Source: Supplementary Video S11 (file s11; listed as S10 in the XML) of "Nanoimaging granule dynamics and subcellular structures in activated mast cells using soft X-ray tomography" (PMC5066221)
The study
The authors use soft X-ray tomography, electron microscopy and fluorescence microscopy to examine organelles in RBL-2H3 cells, a rat basophilic leukemia line used as a model for mast cells, when antigen activates them to degranulate.

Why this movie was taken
It is the live fluorescence part of the work. Cells were sensitized with anti-DNP IgE, stained with LysoTracker Red DND-99 (red, granules) and BODIPY 493/503 (green, lipid bodies), then stimulated with the antigen DNP-BSA (100 ng/ml). Single-panel confocal time-lapse of a field of several cells; the printed clock runs from 0.0 to 45.0 min over 31 frames, so about 1.5 min apart if evenly spaced. Whether 0.0 min is the exact moment of antigen addition is not stated. The white arrows are not explained in the legend. Scale bar 5 µm.

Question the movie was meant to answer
How do the granules and the lipid-body stain behave, in number, brightness and position relative to each other, over 45 min of antigen stimulation?

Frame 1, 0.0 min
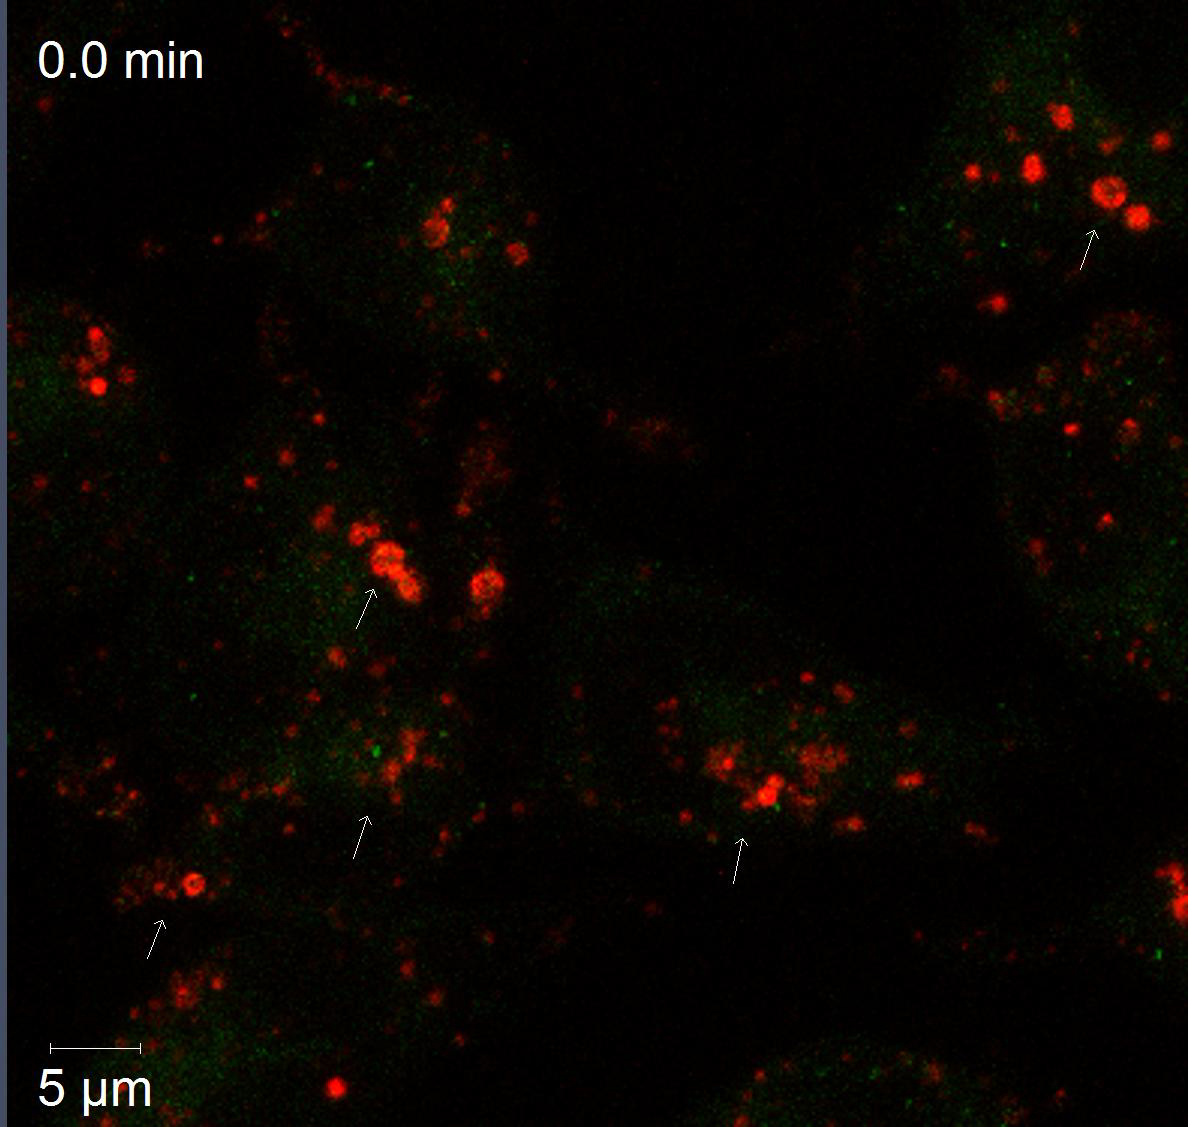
These RBL-2H3 cells carry secretory granules that are really secretory lysosomes: a V-ATPase keeps them acidic, and they store histamine, serotonin and proteases such as β-hexosaminidase. LysoTracker accumulates in any acidic compartment, so it also marks endosomes and ordinary lysosomes, and its signal falls if a granule opens a fusion pore and neutralizes. BODIPY 493/503 partitions into neutral lipid, marking lipid bodies, which in mast cells hold arachidonate for eicosanoid synthesis. DNP-BSA will crosslink the IgE-loaded FcεRI; in mast cells this drives Syk, PLCγ and calcium entry, leading to granule fusion. The experiment asks how both organelle populations respond.

At the start, the cells hold well-acidified granules of very uneven size. Most are puncta well under a micron, but several cells have bodies near 2 µm, some touching, with a dimmer core inside a bright rim. These are probably enlarged or already fused granules, or tight clusters that confocal optics cannot separate. Many granules gather in clumps deep in the cell, with others scattered toward the margins. Neutral lipid is sparse: BODIPY gives a faint cytoplasmic haze, probably from internal membranes, and only a few small lipid bodies, a couple beside granule clusters. Nothing yet shows secretion, though antigen timing is uncertain.

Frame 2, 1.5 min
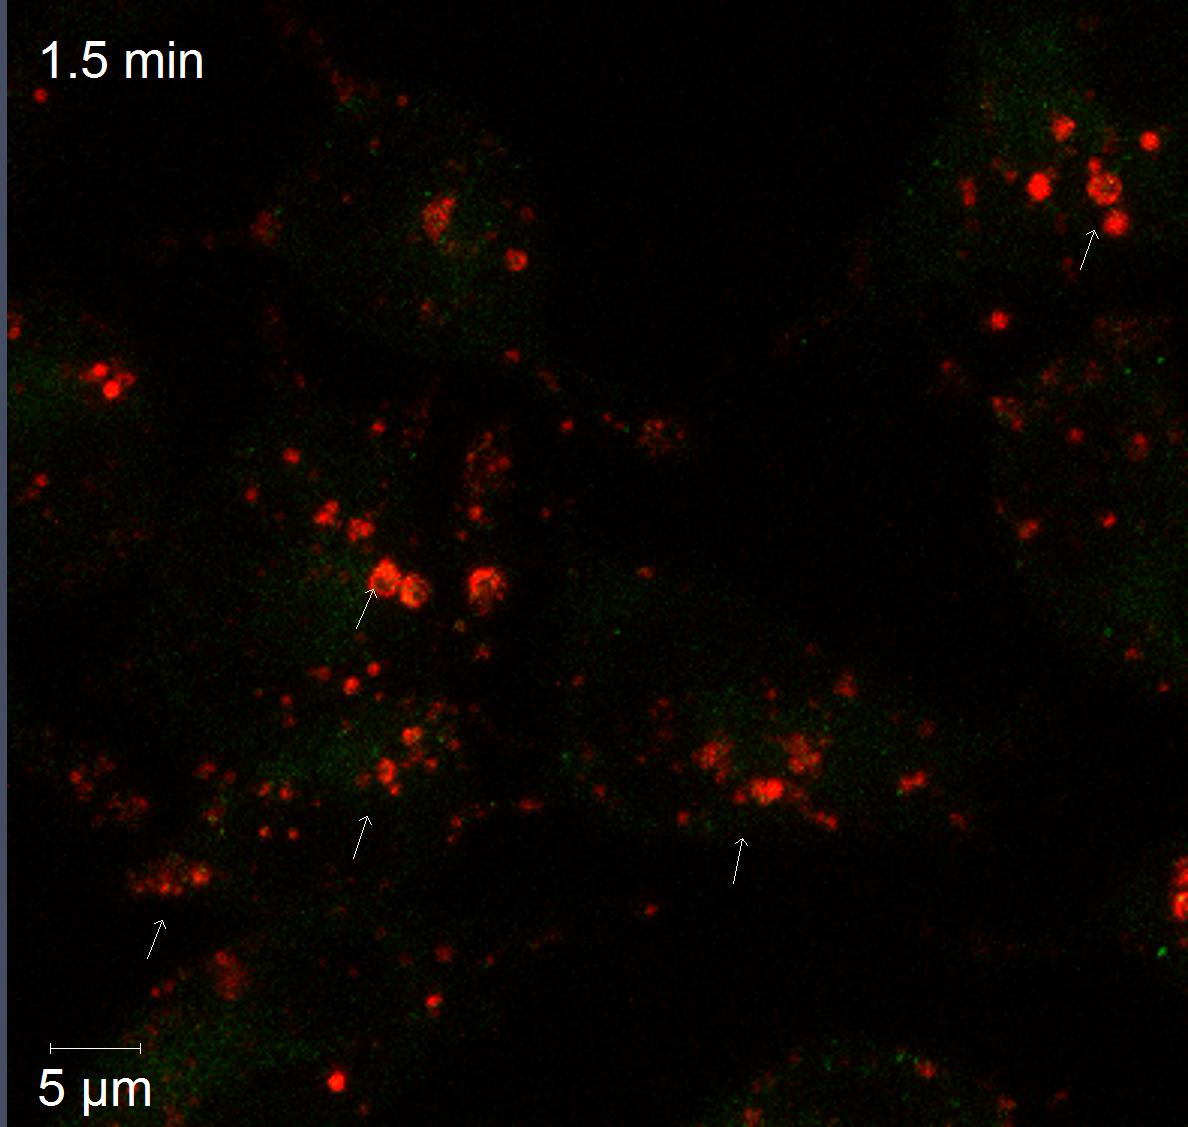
The granules stay acidic and mobile, with no clear secretion yet. The large ones persist, each shifting only about 1 µm in 1.5 min: in the upper-right cell, the partner of the big ring-like granule moves around from its side to just beneath it. This slow net drift suggests organelles jostling or loosely tethered, although brief back-and-forth runs on microtubules would be missed at this sampling. The touching pair in the central-left cell now resolves as two separate rims meeting at a narrow contact, so these granules are adjacent but have not merged, which argues against reading that pair as one fused compartment.

Small puncta rearrange too much to follow individually. Several along the upper-left cell's thin margin fade, but movement out of the optical section explains this as well as fusion and loss of acidity. Lipid bodies remain few. The one beside the lower-left granule cluster is no longer visible, probably having left the focal plane, while another at the right edge persists.

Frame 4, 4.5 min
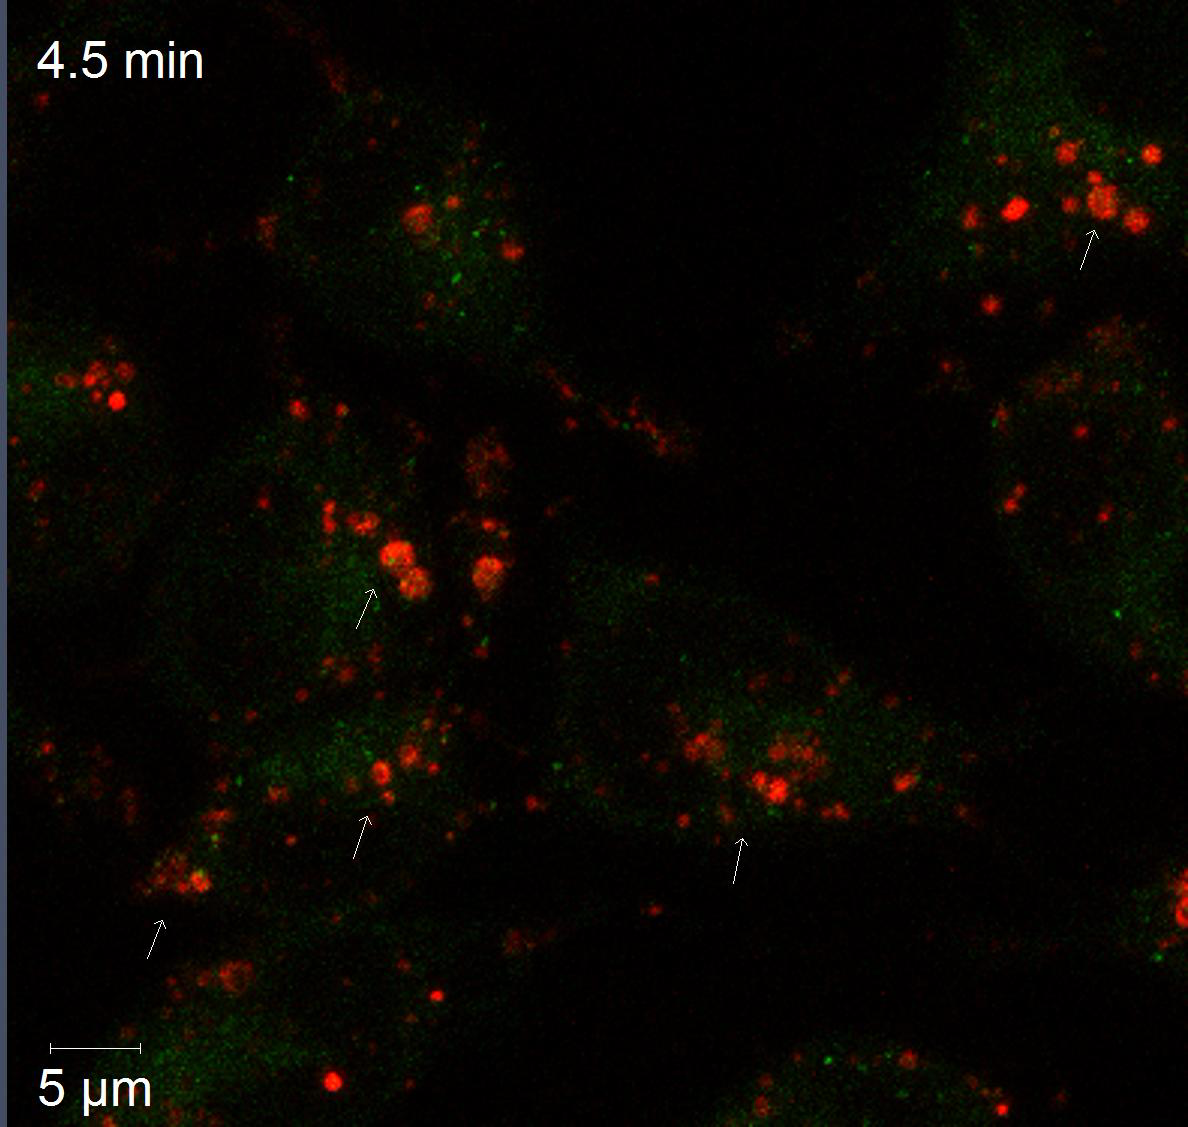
The cells keep their large granules acidic through 4.5 min, so there is still no clear sign of mass secretion, but neutral lipid is becoming more visible. In the upper-left cell, several BODIPY puncta appear around the central granules within the last 1.5 min, and the cytoplasmic haze strengthens in several cells. That is fast for newly built lipid bodies, so existing droplets entering the optical section or continued dye uptake are at least as likely. Most puncta lie beside granules; in the lower-left cluster some BODIPY overlaps LysoTracker, which could mean contact or merely stacking in depth.

The central-left granule pair overlaps at 3.0 min, then separates into two bodies again, turned relative to each other, further evidence of tethering without fusion. In the upper-right cell, the partner swings from beneath the large granule to its side. That granule's dim core is less distinct, probably because the section cuts it at another level.

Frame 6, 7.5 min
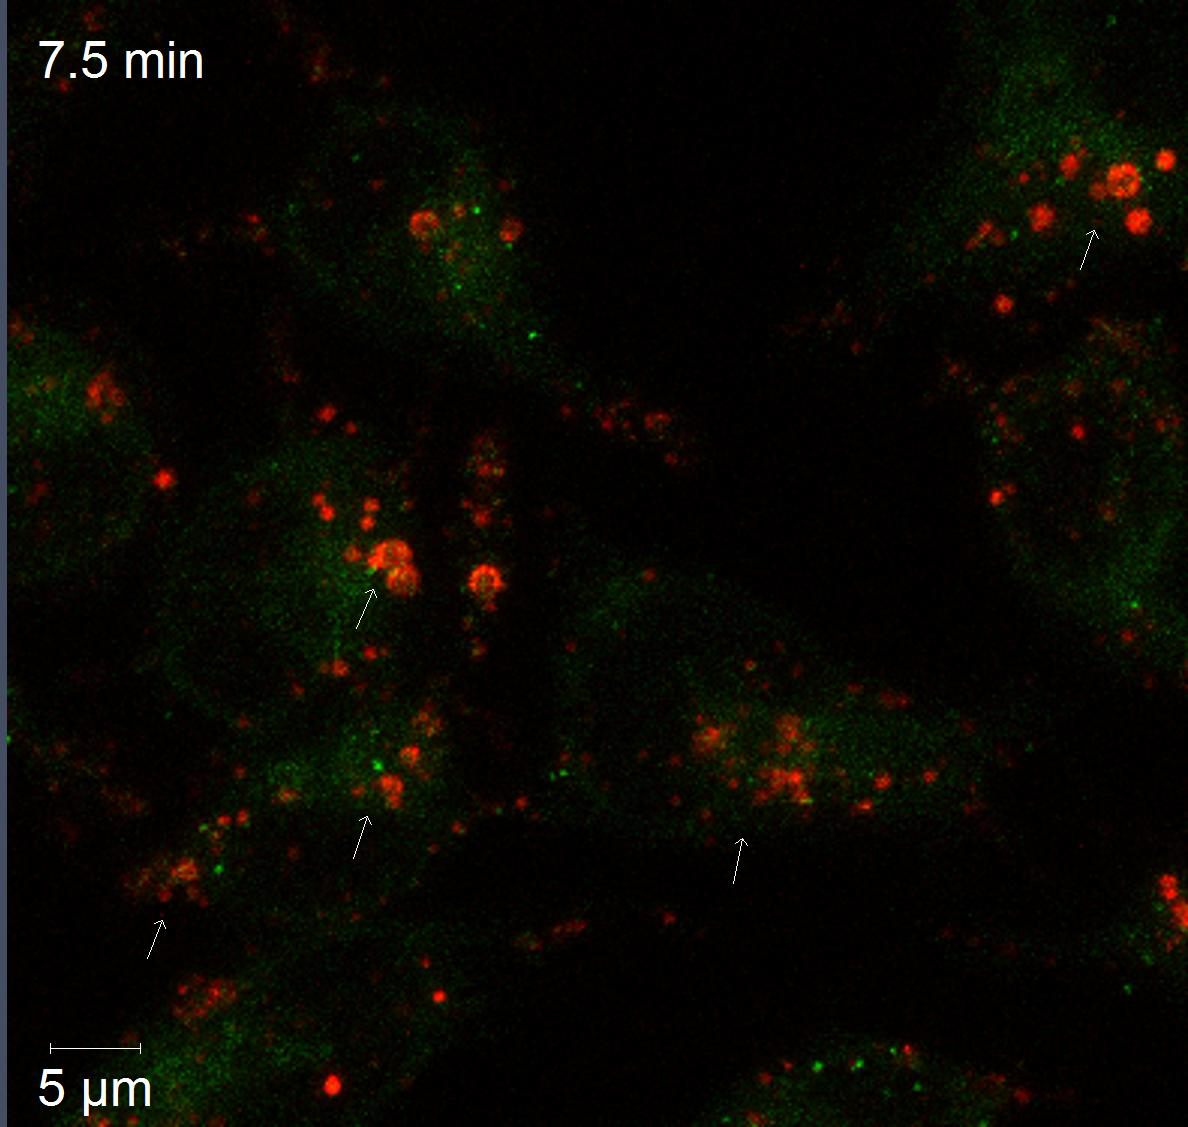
The cells are moving granules rather than visibly emptying them. In the left-edge cell, one bright granule leaves its cluster and travels about 5 µm to the cell margin in two similar steps over 3 min, staying acidic on arrival. Its steady heading suggests directed transport. The net speed, near 0.03 µm/s, is far below the roughly 0.5 µm/s reported for LysoTracker-labelled granules at the edge of stimulated RBL-2H3 cells, where kinesin-1 drives outward movement (PMC8939832), so intermittent microtubule runs are probable. One granule cannot establish that here.

The large granules still meet without merging. The central-left pair opens a gap at 6.0 min, then overlaps again, so any tether is loose. In the upper-right cell, the partner presses against the large granule, then separates. Dim cores reappear there and in several other large granules; a focus shift explains this more simply than simultaneous swelling.

The BODIPY haze strengthens in every cell, by about a quarter since 4.5 min and two-thirds since the start. Puncta brighten along the bottom cell's margin and beside the lower-left granules, while the upper-left cell shows fewer but brighter ones. So rapid and shared a rise suits dye still loading membranes and droplets better than new lipid synthesis.

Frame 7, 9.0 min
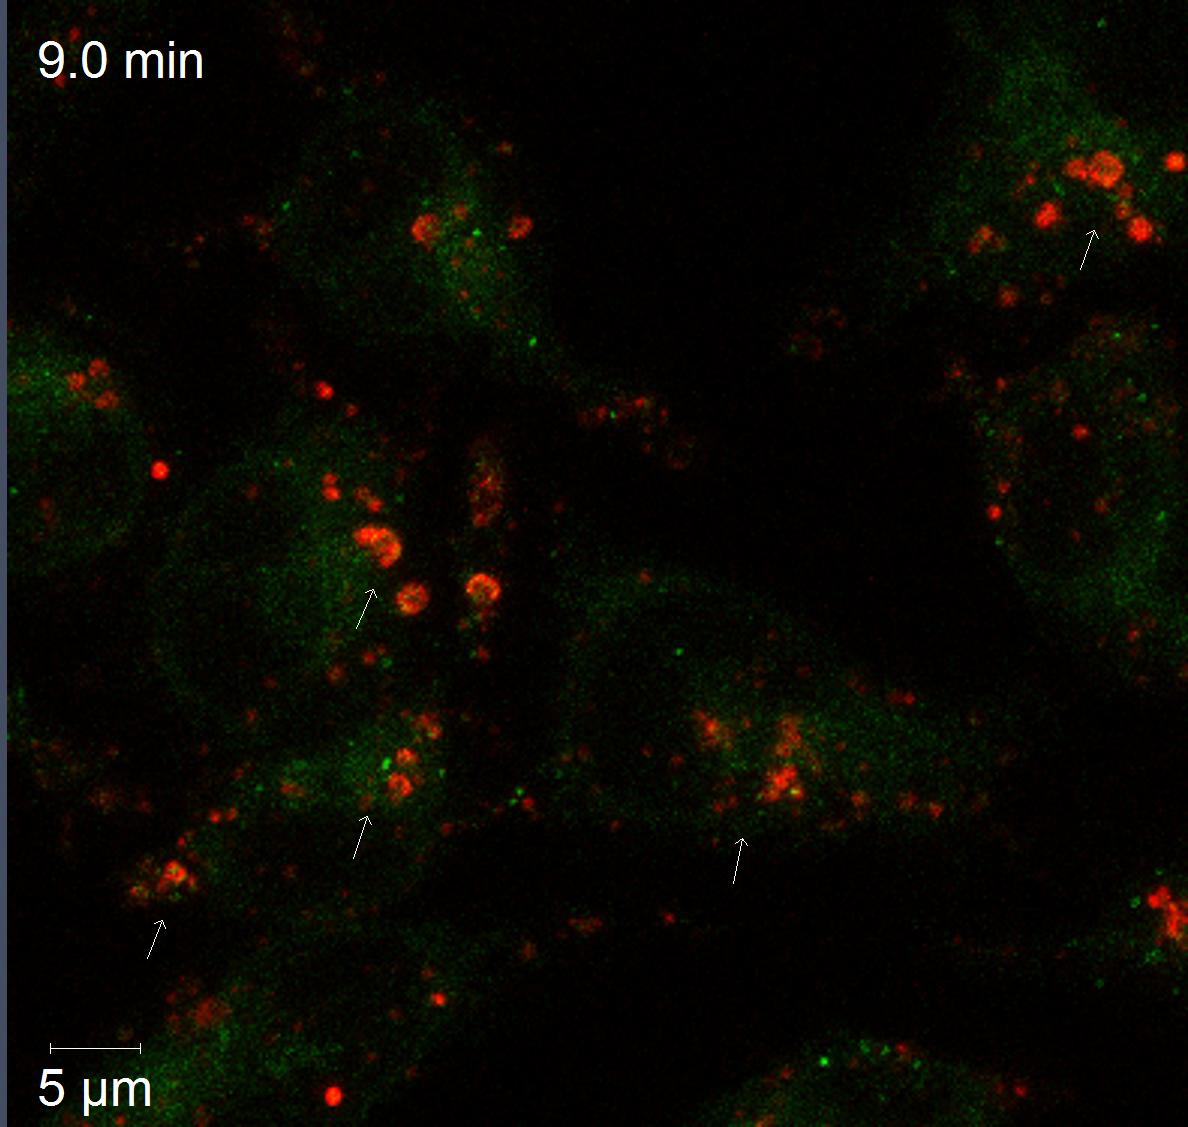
The central-left cell pulls its large granule pair fully apart, showing that they had stayed separate compartments through 7.5 min of contact. Their centres go from about 1.5 to more than 3 µm apart, both still acidic and close to their former size, so any tether between them has been lost or was never there. A smaller granule has meanwhile closed up against the upper one, giving a comma-shaped outline. This could be docking, early fusion or overlap in depth, and only whether it later separates will tell. The upper-right cell does much the same: its large granule moves away from the partner and meets a smaller neighbour.

The granule that reached the left-edge cell's margin stays bright and almost stationary, so arrival has not led to visible release. A granule in the upper-right cell's lower part dims, through either focus or lost acidity.

One lipid body stays beside the lower-left granules, suggesting lasting association. The bottom cell's bright puncta thin out, but across the field the BODIPY puncta lying clear of granules become more numerous along with the haze. More lipid bodies are therefore becoming visible, through dye loading, focus or new formation, which this movie cannot separate.

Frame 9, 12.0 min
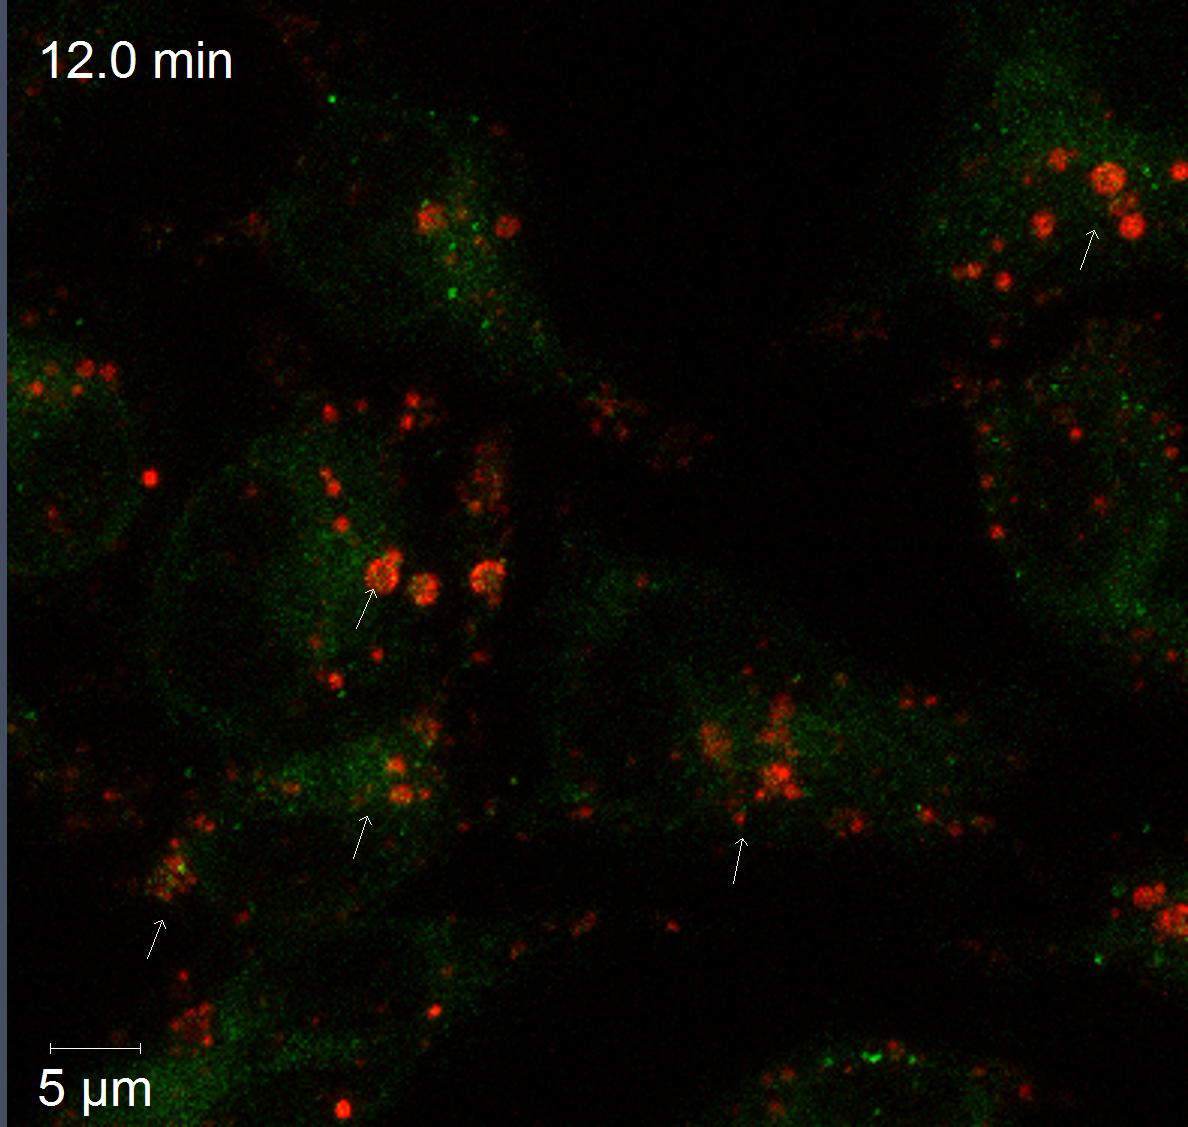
The central-left cell lets its granules adhere, slide past each other and part again, rather than merging them. The small granule that gave the comma shape is a distinct body at 10.5 min and by 12.0 min has moved around the large granule from its upper left to its upper right. It therefore had not fully fused, though the contact could still be docking or overlap in depth. The large partner returns to touch at 10.5 min, then pulls slightly away. In the upper-right cell, the large granule likewise loses its smaller neighbour, meets a lower granule and separates from it.

The left-edge cell's marginal granule stays acidic, so there is still no clear release. In the far lower-left cluster a bright ring-like granule gives way to dimmer, mottled signal, either defocus or lost acidity.

The lipid body beside the lower-left granules fades from view, weakening my suggestion of lasting association. BODIPY puncta brighten again along the bottom cell's margin, so their visibility fluctuates, probably largely with focus.

